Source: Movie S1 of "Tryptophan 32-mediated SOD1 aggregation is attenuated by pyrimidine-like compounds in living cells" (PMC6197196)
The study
The authors ask what the only tryptophan in human SOD1, at position 32 (W32), does in the aggregation of SOD1 mutants linked to familial ALS. They replace it with serine (S32), the residue found in mouse SOD1, and compare the two versions as purified proteins and in cultured cells.

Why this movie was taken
It compares the two versions over time in living cells. HEK293FT cells were transiently transfected with the ALS mutant SOD1-G85R fused to GFP. Left panel, labelled W32: G85R with the native tryptophan. Right panel, labelled S32: G85R with the serine substitution. Grey level is GFP fluorescence, so it shows where the SOD1 fusion protein is and how much there is: soluble protein gives a diffuse signal, protein in inclusions a concentrated one. Widefield imaging, 10x objective, one frame every 30 min; the printed clock runs from 00:00 to 39:30 h. The methods say imaging began about 20–24 h after transfection; the clock probably counts from the start of imaging, but this is not stated. No scale bar is visible.

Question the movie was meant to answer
How does the distribution of SOD1-GFP in the cells change over time, and does it differ between the W32 and S32 versions?

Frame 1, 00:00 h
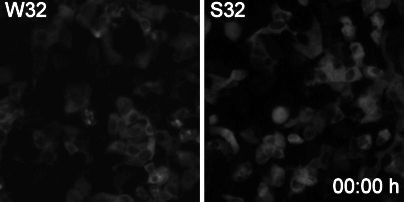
Each cell here is a HEK293FT cell making SOD1-G85R-GFP from a transfected plasmid, so its signal reflects the balance between synthesis, folding, degradation and aggregation. Normal SOD1 is a very stable copper/zinc homodimer that detoxifies superoxide. In other work, G85R binds metals very poorly (PMC4408375) and matures badly, leaving loosened monomers that chaperones and proteasomes must handle; when they fall behind, the protein can collect into inclusions. Tryptophan 32 lies exposed on the β-barrel surface, where it could offer a sticky or oxidisable contact. The experiment asks whether replacing it with serine keeps the mutant protein soluble.

At the start, most expressing cells in both populations still hold the protein diffusely in the cytoplasm. Many nuclei stand out as dark ovals, so the fusion is largely kept out of them; in HeLa cells, G85R is cleared from the nucleus by CRM1-dependent export (PMC5449186), one possible reason. Expression is low and uneven, as expected of transient transfection. A few W32 cells already contain small bright clumps, possibly early inclusions, whereas S32 cells are mostly smooth, including some compact, rounded ones. Average signal is about the same in the two fields, with the brightest S32 cells outshining the brightest W32 cells, so scarcer protein does not readily explain the smoother distribution, though one field each is thin evidence.

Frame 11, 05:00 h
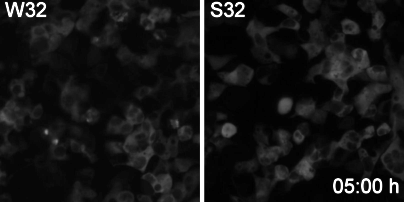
Both populations are still accumulating SOD1-G85R-GFP, so synthesis is probably outpacing removal: diffuse cytoplasmic signal rises in many cells, and W32 cells that were barely visible now show clear rims around dark nuclei. In W32, this growing pool is accompanied by new foci. Among faintly labelled cells, one intense spot is visible by about 01:30 and a second close by between 02:30 and 03:00; both keep brightening to 05:00, consistent with misfolded monomers condensing into compact inclusions once local crowding exceeds chaperone and proteasome capacity. Early foci are not always permanent. A neighbouring W32 cell at the edge of the main cluster begins with two small foci, loses both between about 03:00 and 04:00, and becomes diffusely labelled without leaving its place, which suggests that small clumps can still disperse or be cleared.

S32 cells also brighten but stay mostly smooth, still without a comparable spot. One elongated S32 cell contracts into a bright ball between about 02:30 and 05:00; rounding thickens the cytoplasm, so brightness alone does not indicate aggregation. Mitosis or detachment could explain it, but its neighbour has stayed round for all five hours, too long for a normal mitosis and more suggestive of stress or poor attachment.

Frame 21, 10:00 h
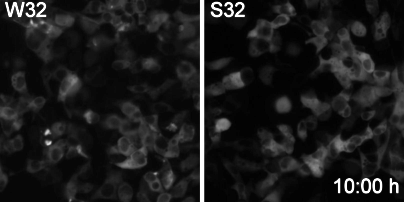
W32 cells are now moving beyond isolated foci, with both growth of existing inclusions and new ones. The paired foci that appeared by 03:00 roughly double in peak brightness between 05:00 and 10:00, with little diffuse protein visible around them. They are therefore durable deposits, probably growing by capturing misfolded monomers or merging smaller aggregates. A nearby small W32 cell, which has carried several puncta since 00:00, gathers them into one bright mass on one side by about 08:30; dynein-driven transport into an aggresome could do this, but these frames cannot show it. Between about 09:00 and 10:00, bright clumps also emerge beside a large W32 cell and a compact focus appears in the lowest cluster. Most W32 cells still keep the mutant diffuse around dark nuclei, so aggregation starts cell by cell.

S32 cells brighten at a similar pace, and average signal remains comparable in the two fields, yet theirs stays largely diffuse, making expression level alone a poorer explanation. One becomes strongly lopsided, with signal beside a dark round region, perhaps a displaced nucleus or a vacuole, but without compact foci. The cell that rounded up earlier remains an undivided ball, making normal mitosis unlikely.

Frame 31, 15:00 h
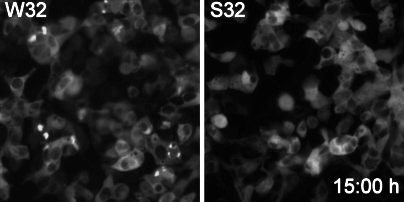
W32 cells are recruiting more of their diffuse SOD1-G85R into inclusions, and one cell shows the transition well. Evenly labelled at 10:00, it carries a ring of small puncta by 11:30, which become fewer, larger and brighter by 15:00 as the space between them darkens. That sequence fits nucleation at many sites followed by coarsening, with inclusions merging or capturing soluble protein, and shows that aggregates need not begin as a single aggresome. The ring may surround the nucleus. Elsewhere, scattered clumps beside a large cell resolve into two compact bodies, a nearby cell gains several foci, and the original pair persists. Many W32 neighbours remain diffuse, so cells probably cross the threshold individually.

S32 cells keep gaining protein, yet most hold it diffusely around nuclei and small dark holes, probably vacuoles. The lopsided S32 cell's signal narrows to a crescent, then a compact bright patch by 15:00: either cytoplasm squeezed beside the dark body or a possible first inclusion. S32 therefore may reduce or delay aggregation rather than abolish it.

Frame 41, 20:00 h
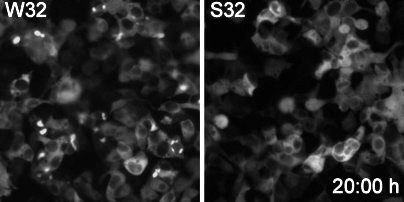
W32 cells keep entering aggregation one at a time, while established inclusions persist. A cell that was smooth at 15:00 has puncta around its dark nucleus by 20:00; another gains a focus that is obvious by 17:30 and then brightens, and small paired foci form in a dim central cell. The ring-forming cell still holds several separate bodies, so coarsening has slowed rather than ending in one aggresome. Its remaining aggregates may be too large or immobile to merge.

S32 cells still lack comparable durable foci. The lopsided cell's bright patch spreads back through its cytoplasm by 16:30, then becomes a crescent again, which favours cytoplasm reshaped around a dark body over an inclusion. Another S32 cell, brighter on one side until 18:00, contracts into a bright ball at 19:00. A bright body, most simply the same cell, then lies more than a cell diameter away at 19:30 and is elongated beside the crowded cluster at 20:00. Its flare therefore probably reflects contraction and loose attachment, not aggregation. Large dark compartments also become more distinct in some bright S32 cells, perhaps vacuoles or crowded nuclei, so staying diffuse need not mean staying healthy.

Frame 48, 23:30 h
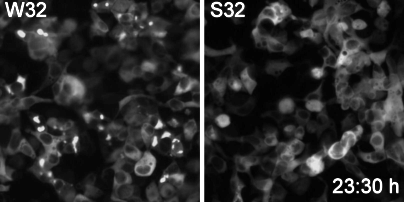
W32 cells can convert their soluble mutant pool into inclusions within a few hours once aggregation starts. The cell that had puncta around its nucleus at 20:00 gathers most of its signal into a large mass on one side by about 22:30, with a smaller deposit opposite. Beside the ring-forming cell, a neighbour with a diffuse, finely speckled rim darkens around 21:00, then carries large deposits flanking its dark centre by 22:00–23:30. Loss of diffuse signal as deposits grow supports recruitment of existing protein rather than new synthesis alone. The ring-forming cell keeps its separate bodies, so the endpoint varies between cells; new small foci also appear in another cluster.

S32 cells show far fewer compact structures, and none forms by a comparable conversion. The loosely attached cell that flared at 19:00 rounds into a ball again by 20:30 and keeps shifting position, so its brightness still follows its shape. The bright chain tightens around large dark compartments, concentrating cytoplasm into rims. A blurred bright body first seen apart from the formerly lopsided cell at about 22:00 lies beside it by 23:00; its drift suggests a loose cell or fragment rather than a new inclusion.

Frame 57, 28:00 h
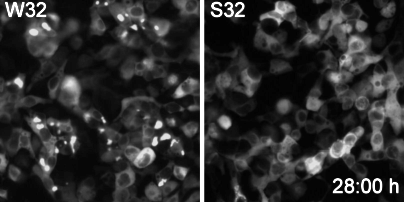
W32 cells are now mostly maintaining and consolidating deposits rather than clearing them: compact inclusions in several clusters last the whole interval, as expected if proteasomes and chaperones cannot readily dismantle them. Consolidation is visible in the ring-forming cell, where neighbouring bodies join into an arc by about 26:00 and leave two main deposits at opposite sides, so its coarsening has resumed. The original pair draws together until its bodies nearly touch by about 25:30, yet two lobes remain. Recruitment still continues, with a small focus near the lower cluster sharpening by about 26:00. A large W32 cell rounds up at about 26:30; a bright crescent beside its dark compartment preceded the rounding and becomes a more intense patch, either a new inclusion or cytoplasm thickened by contraction.

S32 cells remain largely diffuse despite ample protein. The loosened bright ball drifts against a neighbouring cluster by 27:00, so its brightness again reflects cell shape. One small rounded S32 cell develops a mottled rim by 27:00–28:00, possibly fine early aggregates or merely shrinking, folded cytoplasm. Elsewhere a narrow, branching S32 band between dark neighbours brightens steadily; squeezed cytoplasm is likelier than a round inclusion, but it does not fade as other bright patches have.

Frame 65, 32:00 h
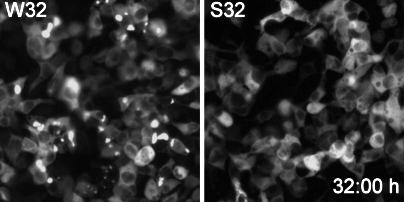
W32 cells are still starting new aggregation late in the recording. Below the main clusters, fine puncta first appear in a dim patch around 29:30 and by 32:00 form a loose scatter of distinct specks extending into a diffusely labelled neighbour. They probably mark nucleation at many sites, as in the ring-forming cell, and show that even a small visible pool of mutant can aggregate. Two further foci appear near the right-hand cluster, one abruptly at 31:00 and one strengthening from 30:00 to 32:00. Older deposits are not cleared: two beside a large, dim, rounded cell draw together into a touching chain by about 30:30, although their outlines remain partly separate. The rounded W32 cell's patch stays much brighter than the rest of its cytoplasm, so an inclusion and locally thickened cytoplasm both remain possible.

The S32 cell with the mottled rim turns lacy around dark holes without coarsening into large foci, so shrinkage or vacuolation now seems likelier than aggregation. The loose ball now lodged against the crowded cluster looks compact at 29:30, then narrows through 32:00, a change that contraction could explain. The branching S32 band keeps brightening. Most S32 protein stays diffuse.

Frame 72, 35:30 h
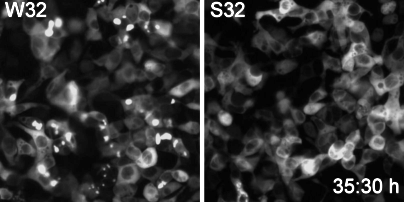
W32 cells keep adding to their inclusion load, with few signs of clearance. The focus that strengthened up to 32:00 at the edge of the right-hand cluster reaches its full contrast by about 32:30 and holds it to 35:30, consistent with local recruitment that then runs down. The late scatter stays as many separate specks, several brighter than before; limited mobility, and around the dimmer specks a depleted soluble pool, may be slowing coarsening. One older deposit goes the other way: the single mass in the cell whose perinuclear puncta were first seen at 20:00 loses about a quarter of its bright area, while most others hold or grow. One W32 cell spreads and extends a process between deposits while keeping its SOD1 smooth around its nucleus, so contact with them has not visibly seeded aggregation here. The large rounded W32 cell also respreads, but its patch persists as a ridge beside the dark compartment, keeping an inclusion possible.

S32 cells remain mostly diffuse. The lodged ball's bright spot fades by 35:30, and another cell's crescent sharpens around a dark compartment, both more like changing cell shape or focus than durable aggregation. The branching band, however, persists. A compact bright S32 cell becomes rounder, still without resolved foci.

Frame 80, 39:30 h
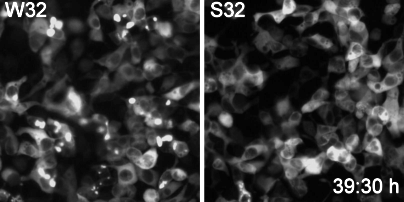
W32 cells end the recording mainly rearranging deposits they already hold. Near the centre, an elongated focus rounds into one compact spot by about 37:30, and by 39:00 two neighbouring deposits are joined by a thin bright strand, perhaps cytoplasm stretched between them or material being drawn out. The late scatter has begun to coarsen, with its two uppermost specks joining by about 37:00, but has not collapsed into one body, supporting limited mobility or a depleted soluble pool. Most deposits persist; the shrinking mass noted earlier is still smaller, with diffuse signal now visible around its nucleus, which could be partial dispersal, new synthesis or a change of focus. The large cell's ridge outlasts its respreading, which favours an inclusion without excluding thick cytoplasm.

In S32, the sharp crescent relaxes as its cell changes shape, so it was probably not a durable deposit. Another S32 cell's smooth rim breaks into two or three small bright spots between about 37:30 and 39:30, resembling the onset of the W32 ring, though too late to see whether they grow. A bright patch between dark compartments in the crowded cluster and the branching band both persist and stay ambiguous. Overall, the serine version stays largely diffuse, so tryptophan 32 probably promotes visible inclusion formation; small oligomers would escape detection, and many W32 cells also remain diffuse.

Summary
Transfected HEK293FT cells keep making SOD1-G85R-GFP, and its distribution reflects synthesis, removal by chaperones and proteasomes, and self-association of misfolded protein. At 00:00 most cells of both versions hold it diffusely around dark nuclei, though a few W32 cells already contain clumps. Average signal rises about fourfold in both fields, fastest in the first 20 h, so synthesis probably outpaces removal. W32 cells form inclusions one at a time: a pair appears between 01:30 and 03:00, one cell's ring of puncta coarsens between 11:30 and 15:00, and other cells convert within a few hours around 20:00–23:30. Soluble signal falls as these deposits grow, supporting recruitment of existing protein. New foci still arise after 29:30. Established inclusions move, touch or merge and mostly persist to 39:30, suggesting that they resist clearance, but one cell's small early foci vanish by 04:00 and one large deposit shrinks late. S32 cells reach a similar average signal yet mostly stay diffuse; many of their bright patches are transient effects of rounding, contraction or crowding, and several successive ones are probably a single loose cell that drifts across the field.

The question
The two versions differ clearly. W32 protein goes from mostly diffuse to a mixture of diffuse cells and cells with compact, durable inclusions: by one contrast criterion there are none at 00:00, about 10 compact bright structures at 15:00 and about 30 from 23:30 onward. By the same criterion S32 has none through 15:00 and no more than about seven later, at a similar average signal. The movie therefore answers the distribution question clearly for these fields, but only partly supports a general role for W32: there is one field per version and no independent measure of expression, and the brightest structures reach the display limit. A few S32 structures remain ambiguous, including a persistent branching band and a late rim of small spots from about 37:30, so substitution may reduce or delay aggregation. In CHO cells, W32S lowered the fraction of G85R-YFP cells with inclusions more than 2.5-fold at 24 h, and the effect lasted to 48 h, yet the protein still exposed a misfolding epitope (PMC6991973). Staying diffuse therefore need not mean being folded, and small oligomers would be invisible.

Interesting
1. W32 cells wait very different times before aggregating, then convert within hours, and even a dim patch forms puncta. Rare nucleation, rather than a simple concentration threshold, could explain this. Moderately sure; track single cells with a co-expressed reference protein and relate onset time to SOD1 level.

2. W32 inclusions coarsen at different rates: the ring of puncta reduces to two main deposits by about 26:00 and the early pair becomes a two-lobed body, while the late scatter keeps most of its specks separate for about 10 h. Soluble supply, transport or material state may differ; inclusions of another mutant, A4V, contain a partly mobile fraction (PMC4544019). Sure of the forms, unsure of the cause; photobleach inclusions and depolymerise microtubules with nocodazole, using confocal imaging.

3. Visible aggregation and cell condition may be uncoupled. The early inclusion pair remains recognisable for about 36 h, although its host cell is hard to outline, while some diffuse S32 cells stay rounded or develop large dark compartments. Inclusions might be tolerated and soluble protein stressful, but transfection stress is equally possible. Low confidence; add death and vacuole markers, with wild-type SOD1-GFP and GFP-only controls.

